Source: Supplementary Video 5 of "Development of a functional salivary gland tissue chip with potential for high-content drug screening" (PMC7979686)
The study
The authors take small cell clusters from mouse submandibular or human parotid glands, seal them in a degradable PEG hydrogel inside arrays of tiny round wells (microbubbles) in silicone (PDMS), and culture them as salivary gland mimetics for testing drugs and radiation.

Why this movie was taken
It is a representative whole-chip calcium recording of human parotid mimetics at day 7 of culture, given the muscarinic agonist carbachol (CCh, final 1 µM). Cells are loaded with Calbryte 520 AM, a dye that is brighter when intracellular calcium is higher. The red-to-yellow-white colours appear to be a false-colour intensity scale, but no key is given. Wells are about 320 µm at their widest, made from a template with 600 µm spacing. The methods give one frame every 5 s for about 3 min, with CCh pipetted in at about 60 s (a figure legend for the mouse assay says 30 s); no clock or addition mark is seen in the two frames checked. The scale bar has no printed length.

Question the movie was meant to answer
Does the calcium signal in the mimetics across the chip change when carbachol is added, and if so, in which ones and when?

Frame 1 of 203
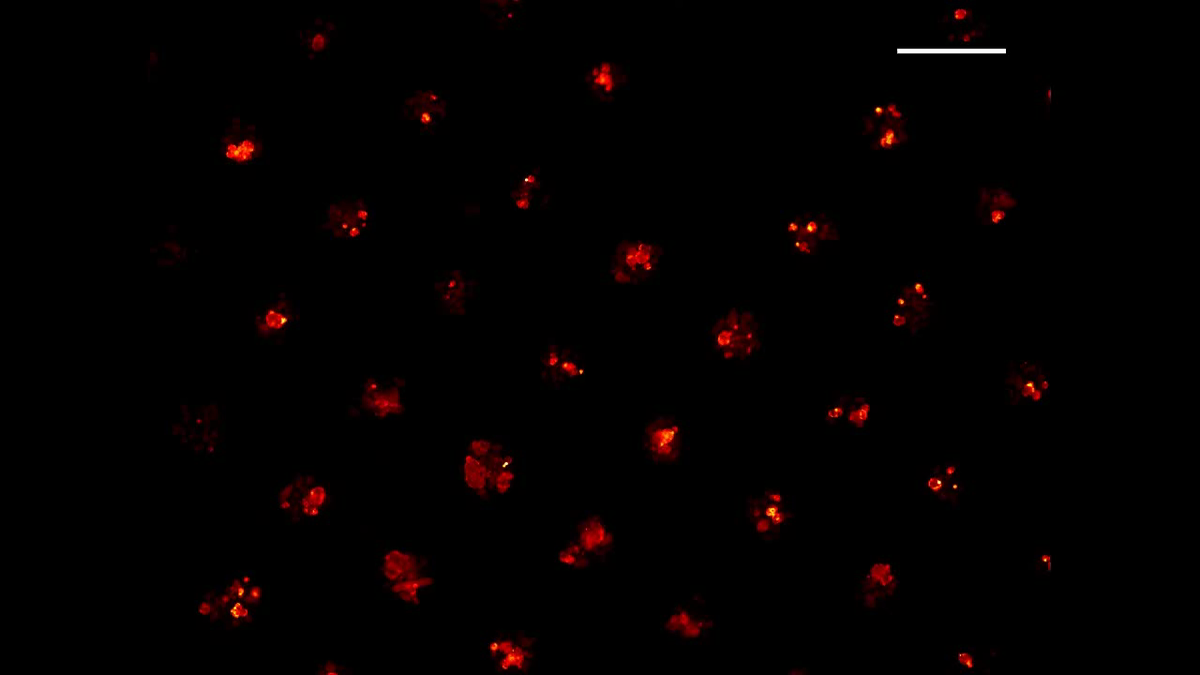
Each lit island is one mimetic: human parotid cells, seven days in culture, held in degradable PEG gel within a microbubble well. In the gland, acinar cells secrete saliva when acetylcholine acts on muscarinic receptors, mainly M3 with some M1. Through Gq and phospholipase C, these receptors generate IP3, which releases calcium from the endoplasmic reticulum; store-operated entry then sustains the rise. Calcium opens apical TMEM16A chloride channels and basolateral potassium channels, and the resulting salt transport draws water into the lumen. Carbachol will test whether cultured cells retain the calcium limb of this pathway; Calbryte does not report secretion itself.

The mimetics are presumably at rest, since carbachol should come later, though nothing in the frame marks its addition. Nearly every well shown holds dye-retaining cells, so esterase activity and intact membranes probably survive in many of them. Their organisation varies: some mimetics form broad, lobed, evenly dim aggregates, while others contain a few bright rounded cells or clumps among fainter neighbours. The brightest spots could be cells with high resting calcium, including stressed or dying ones, but denser packing, heavier dye loading or better focus would look the same with this single-wavelength dye. Each mimetic's response must therefore be judged against its own baseline.

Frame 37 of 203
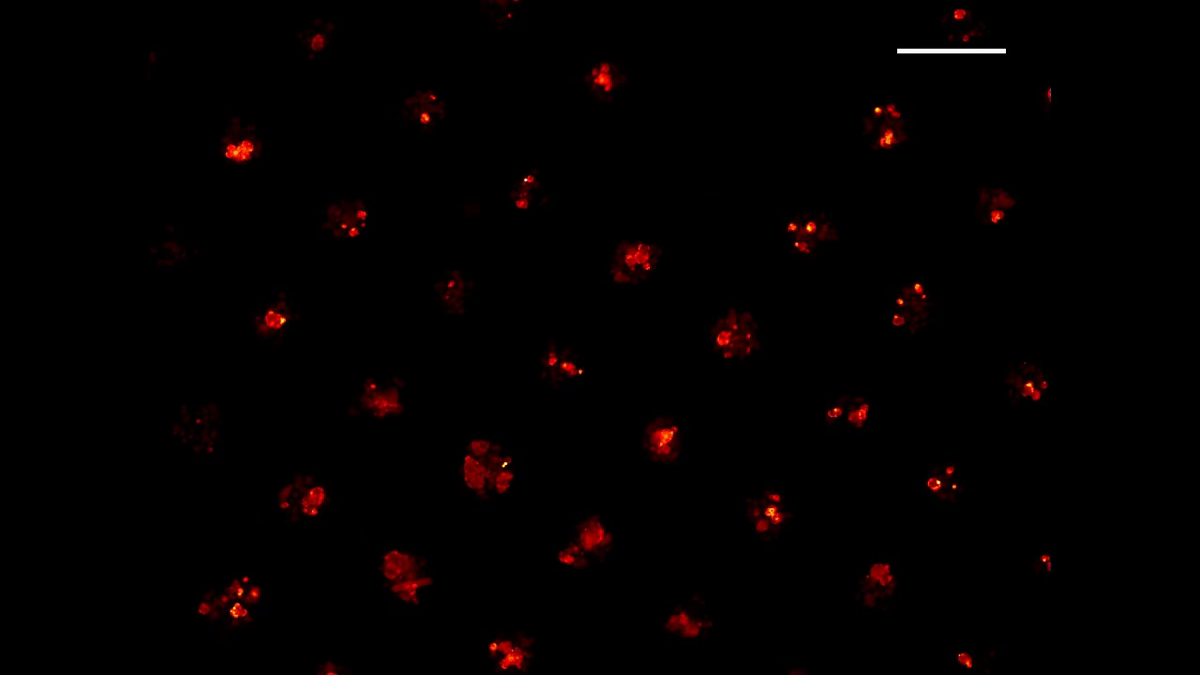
The mimetics are at rest: no unit raises its calcium signal, and the same cells stay bright beside the same dim neighbours. This is what unstimulated secretory cells should do: with little muscarinic drive, IP3 stays low, and SERCA and plasma-membrane pumps probably balance the slow leak of calcium into the cytosol. What does change is a gentle fade of about 7% shared by almost every mimetic. A loss this uniform across separate wells is more likely bleaching or dye leak than calcium clearance, so later responses must be read against a falling baseline.

The images renew only about once every 3.6 frames, so this interval holds about 11 distinct images. At the stated 5 s each that is roughly 50 s, still before a 60 s addition, and a lack of response here says nothing about receptor function. The steadiness also argues against brief spontaneous spikes in the brightest cells; chronically raised calcium, heavier dye loading or dense packing all still fit. Very fast local events could escape this sampling.

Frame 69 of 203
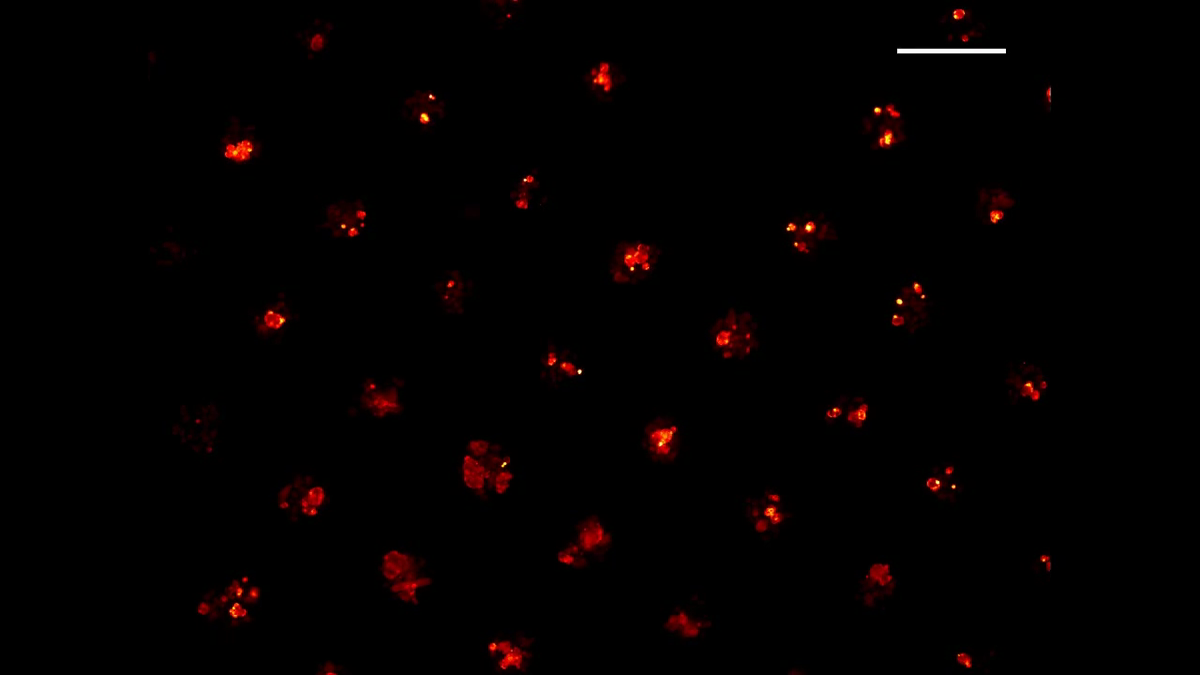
A calcium response sweeps through the upper part of the chip, starting abruptly at about frame 45. Bright cells and small clumps step up together in several mimetics of the upper right and centre, while the upper-left ones follow some 5 to 15 frames later. By frame 69, 14 of 33 whole mimetics stand more than 5% above their level just before, and about a third of the bright units are up by 10% or more, the strongest nearly fourfold, at the lower edge of a central mimetic. The lowest mimetics and most broad dim lobes keep fading, so this is not a change in illumination.

At 5 s per distinct image the first step falls at about 60 s, the stated time of carbachol addition. No mark shows the drug, but a near-synchronous rise in separate wells after a flat baseline is hard to explain by spontaneous activity or stress, so muscarinic release of stored calcium is the likeliest cause. The order from one side of the chip to the other probably reflects drug spreading, since the wells do not touch. Most rises hold, as store-operated entry would allow. Response is patchy within a mimetic: one unit rises while its neighbour does not, and in one upper-left mimetic the upper unit lights up only after frame 58, well after the lower one.

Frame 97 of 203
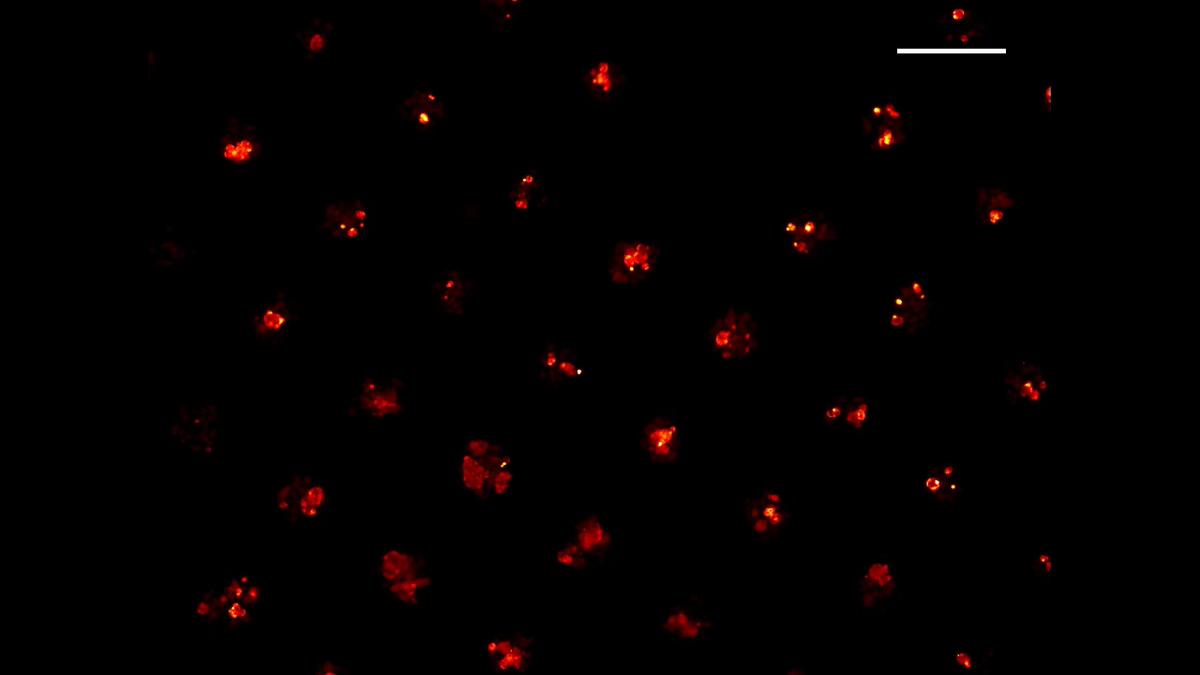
The early responders now split into cells that hold calcium up and cells that let it fall. Several central mimetics stay on a plateau, with the unit at the end of the small central cluster still bright, while some at the right and centre sag from their peak and the upper unit of the upper-left pair partly dims. A plateau suggests that store-operated entry is balancing the pumps under continued agonist; a sag suggests stores emptying, receptor desensitisation or weaker entry. In mouse submandibular acini, carbachol gives a spike at about 12 s and then a plateau above rest (PMC6706108), a similar sequence.

New responses appear later and more slowly. In a mimetic at the lower right, a ring-shaped unit about 60 µm across begins a steady climb, lifting the whole mimetic by about 17%, and one at the upper left edge also creeps up. The bottom rows otherwise mostly keep fading. Carbachol has to mix across the chip and then diffuse into gel-filled wells a few hundred micrometres across, so a late, gradual rise away from the first responders probably means slow delivery. These wells cannot yet be called non-responders.

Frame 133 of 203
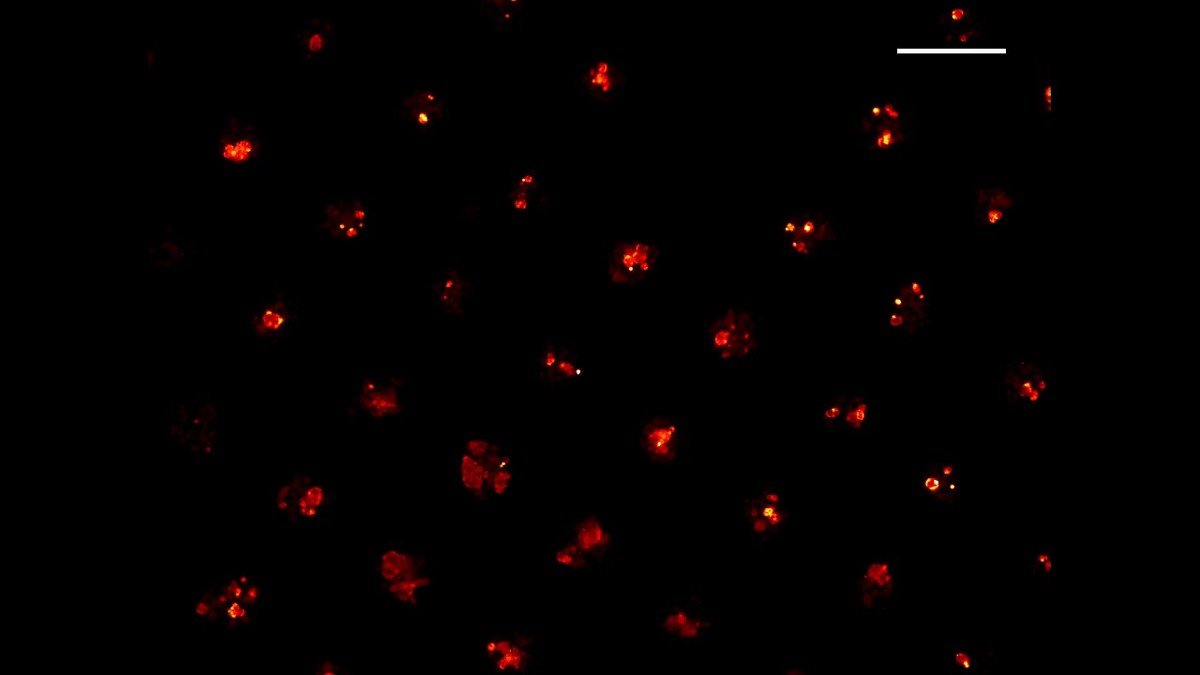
The response has reached the lower right of the chip. Mimetics there that had only been fading, some of them turning just before this interval, now gain calcium signal: the ring-shaped unit goes on brightening and lifts its mimetic by about a fifth, a clump in the mimetic beside it whitens, and two mimetics nearer the bottom rise by about 7% and 17%. In the one at the very bottom a small tip brightens most. Farther up, the units that responded first mostly stay above their earlier baseline or sag slowly, and the broad dim lobes fade a little more.

These later rises build over many images rather than in one step. Gradual arrival of carbachol would do this, because a slowly rising dose recruits store release and calcium entry gradually; weaker receptor coupling in these cells could add to the delay. A focus change is unlikely, since single units climb while others in the same well do not. At 5 s per distinct image frame 133 lies about 3 minutes into the recording and about 2 minutes after the first responses, so slow delivery remains a good explanation for late responders. Wells still silent may have lost muscarinic coupling, which acinar cells can lose in culture, or may not yet have seen enough drug.

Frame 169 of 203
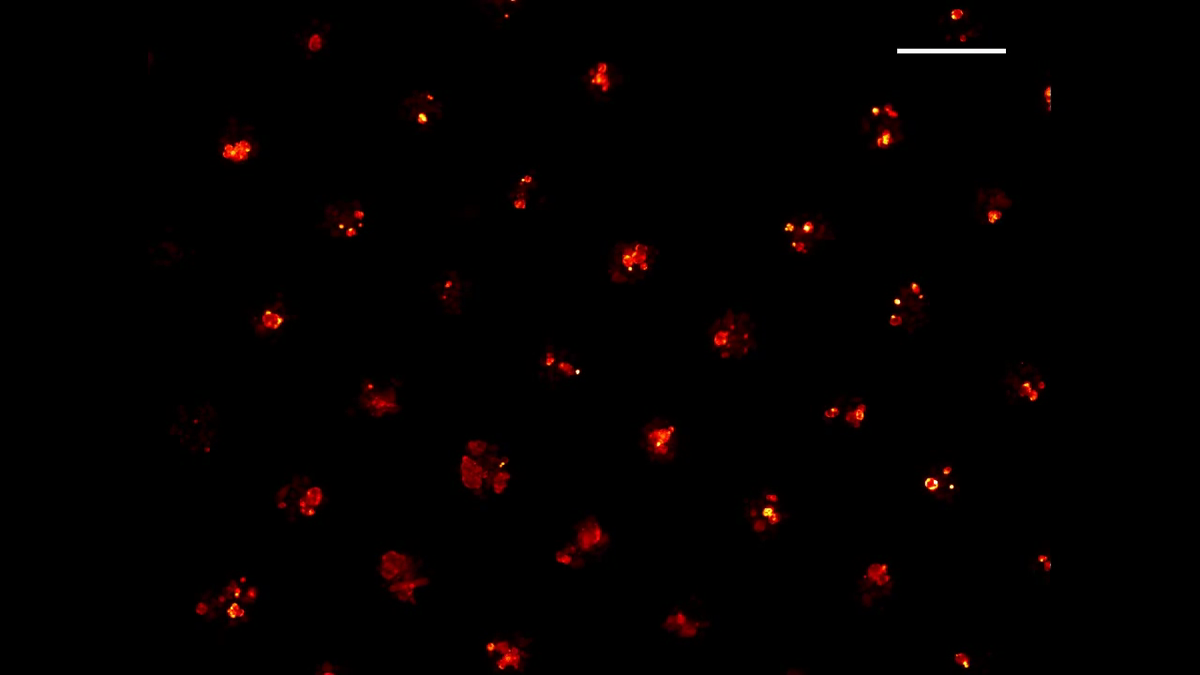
The lower-right mimetics continue to load calcium while most of the chip holds its level. The ring-shaped unit gains still more, raising its mimetic by another 10%, and two neighbours climb by 5 to 6%; in one of them a small spot on the edge of a dim lobed mass brightens. A few mimetics along the bottom left have stopped fading and edge upward. The first responders keep most of their rise, so calcium entry probably still offsets clearance about 3 minutes after they began, taking 5 s per distinct image.

The bottom rows therefore seem slow rather than all silent, as expected if carbachol reaches them late. Cells that have only faded since the start remain candidates for weak muscarinic coupling, but a missed low dose is not excluded.

The outlines of the quiet lobed aggregates hold to within about 5%. In fresh acini, muscarinic calcium opens potassium and chloride channels and the salt loss shrinks the cells; no such shrinkage is evident in these aggregates, but they are also the ones with little calcium response, and in the bright responders a modest volume loss could not be separated from the change in brightness.

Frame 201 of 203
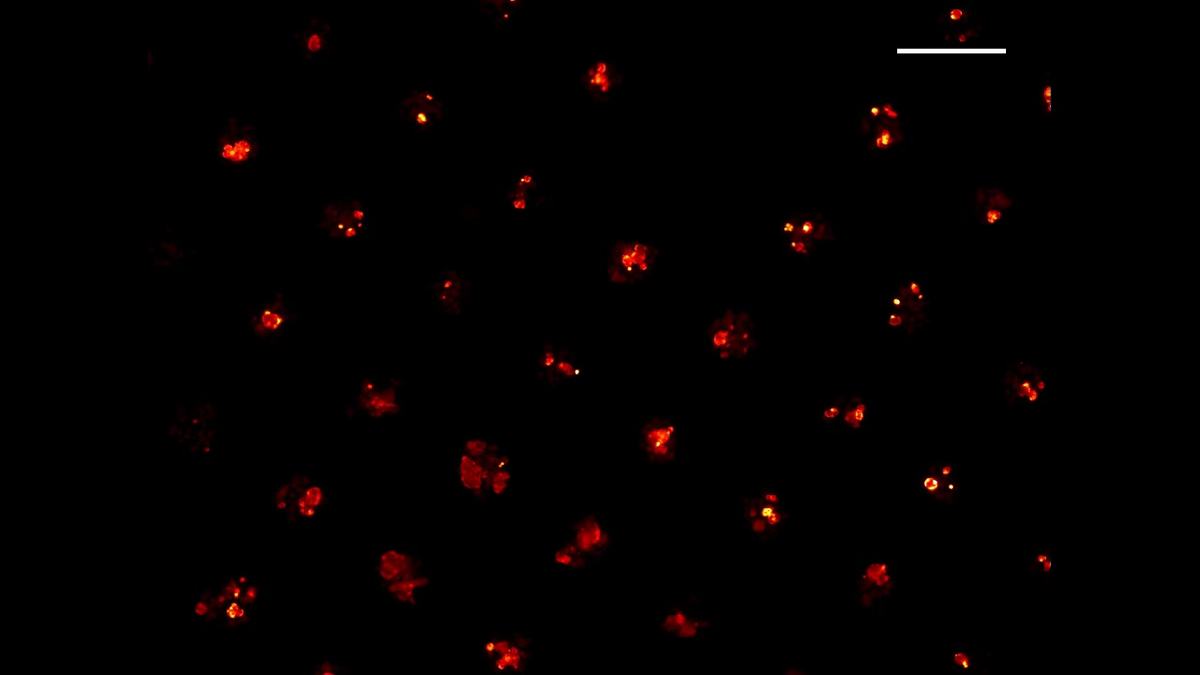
The mimetics end the recording with calcium still raised in most responders and no whole mimetic changing by more than 5% upward in this last stretch. The slow climb of the ring-shaped unit at the lower right is levelling off, and a few units along the bottom still creep up, one of them by about a quarter. No wave or regular oscillation is seen. The units that stepped up at about frame 45 mostly remain above their pre-response level, which carbachol left in the bath could explain: IP3 keeps stores partly empty, and store-operated entry balances pumping by SERCA and the plasma membrane. A lasting calcium load from stress would look the same in any one cell, but not the shared onset.

Over the whole movie, 23 of 33 whole mimetics rise by more than 5% above their fading baseline at some point, so the response is widespread but patchy and staggered. The quiet minority may have lost muscarinic coupling in culture, may have received little drug, or may respond too weakly to see. An addition mark, a vehicle control, atropine and a final ionophore dose would help distinguish these possibilities.

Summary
In salivary acinar cells, muscarinic agonists act through Gq and IP3 to release stored calcium; calcium entry sustains the rise, and calcium-gated channels then drive fluid secretion. Calbryte reports only the calcium step.

From frame 1 to about 44 the human parotid mimetics stayed at rest, with a uniform fade of about 10% that fits bleaching or dye leak. At about frame 45, cells and small clumps in many mimetics of the upper right and centre stepped up almost together; the upper left followed within about 15 frames. Mimetics at the lower right rose more slowly, from about frames 60 to 110, and a few along the bottom later still. Early responders either held a plateau or sagged, and most stayed raised to the end. Broad dim lobes mostly kept fading.

The movie holds about 57 distinct images, each shown for about 3.6 frames. At 5 s per image it lasts nearly 5 minutes, longer than the stated 3, and the first rise falls at about 60 s. From the 600 µm well spacing, many bright units are about 25 µm or more across, so they may be small clumps rather than cells.

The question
Yes: the calcium signal rises, in most mimetics but only in some units of each. No bright unit rose by 10% before frame 44; 53 of 150 did so between 44 and 69, and about 83 did by the end. Of 33 whole mimetics, 23 rose more than 5% above their fading baseline at some time. Frames 43 and 58 show the first step best: the end of the small central cluster, the lower edge of the central mimetic (nearly fourfold) and one unit toward the right. Frames 69 and 169 show the late lower-right responders. Median onset was about frame 47 to 50 in the upper two-thirds of the chip and about 90 to 125 in the lower third.

The sharp onset at the stated addition time makes carbachol the likely cause. Without an addition mark, vehicle control or blocker, the movie does not prove it, and latencies depend on the 5 s interval.

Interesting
First, the response spreads across the chip although the wells are separate, with the lowest rows a minute or more behind on the 5 s clock. Drug mixing and diffusion into gel is the likely reason. The delay is fairly certain, its cause is not. Test by adding a fluorescent tracer with the carbachol, or by pipetting from the opposite side.

Second, the human response is patchy and often sustained, whereas in the companion whole-chip mouse recording most mimetics rise together at about frames 31 to 45 and then decay. Human cultures may mix acinar-like with duct-like or dedifferentiated cells, or differ in calcium entry or clearance. The contrast is clear but rests on one chip each. Test with atropine, store-operated entry blockers, and M3, aquaporin-5 and keratin staining of the same wells.

Third, the slow climber at the lower right has a bright rim and dimmer centre, about 60 µm across, and its rim rises by half to more than double. It could be a cell layer around a lumen, or a clump with a poorly loaded or dying core. The shape is moderately certain, a lumen only a guess. Test with confocal sections, ZO-1 and a death stain.

Fourth, larger mimetics tend to respond less, but several of the large lobed ones also sit where the response came late, and the link weakens once position is allowed for. Size may limit dye or drug penetration, or large clumps may couple poorly. Test response against size with uniform drug delivery and ATP and ionophore controls.

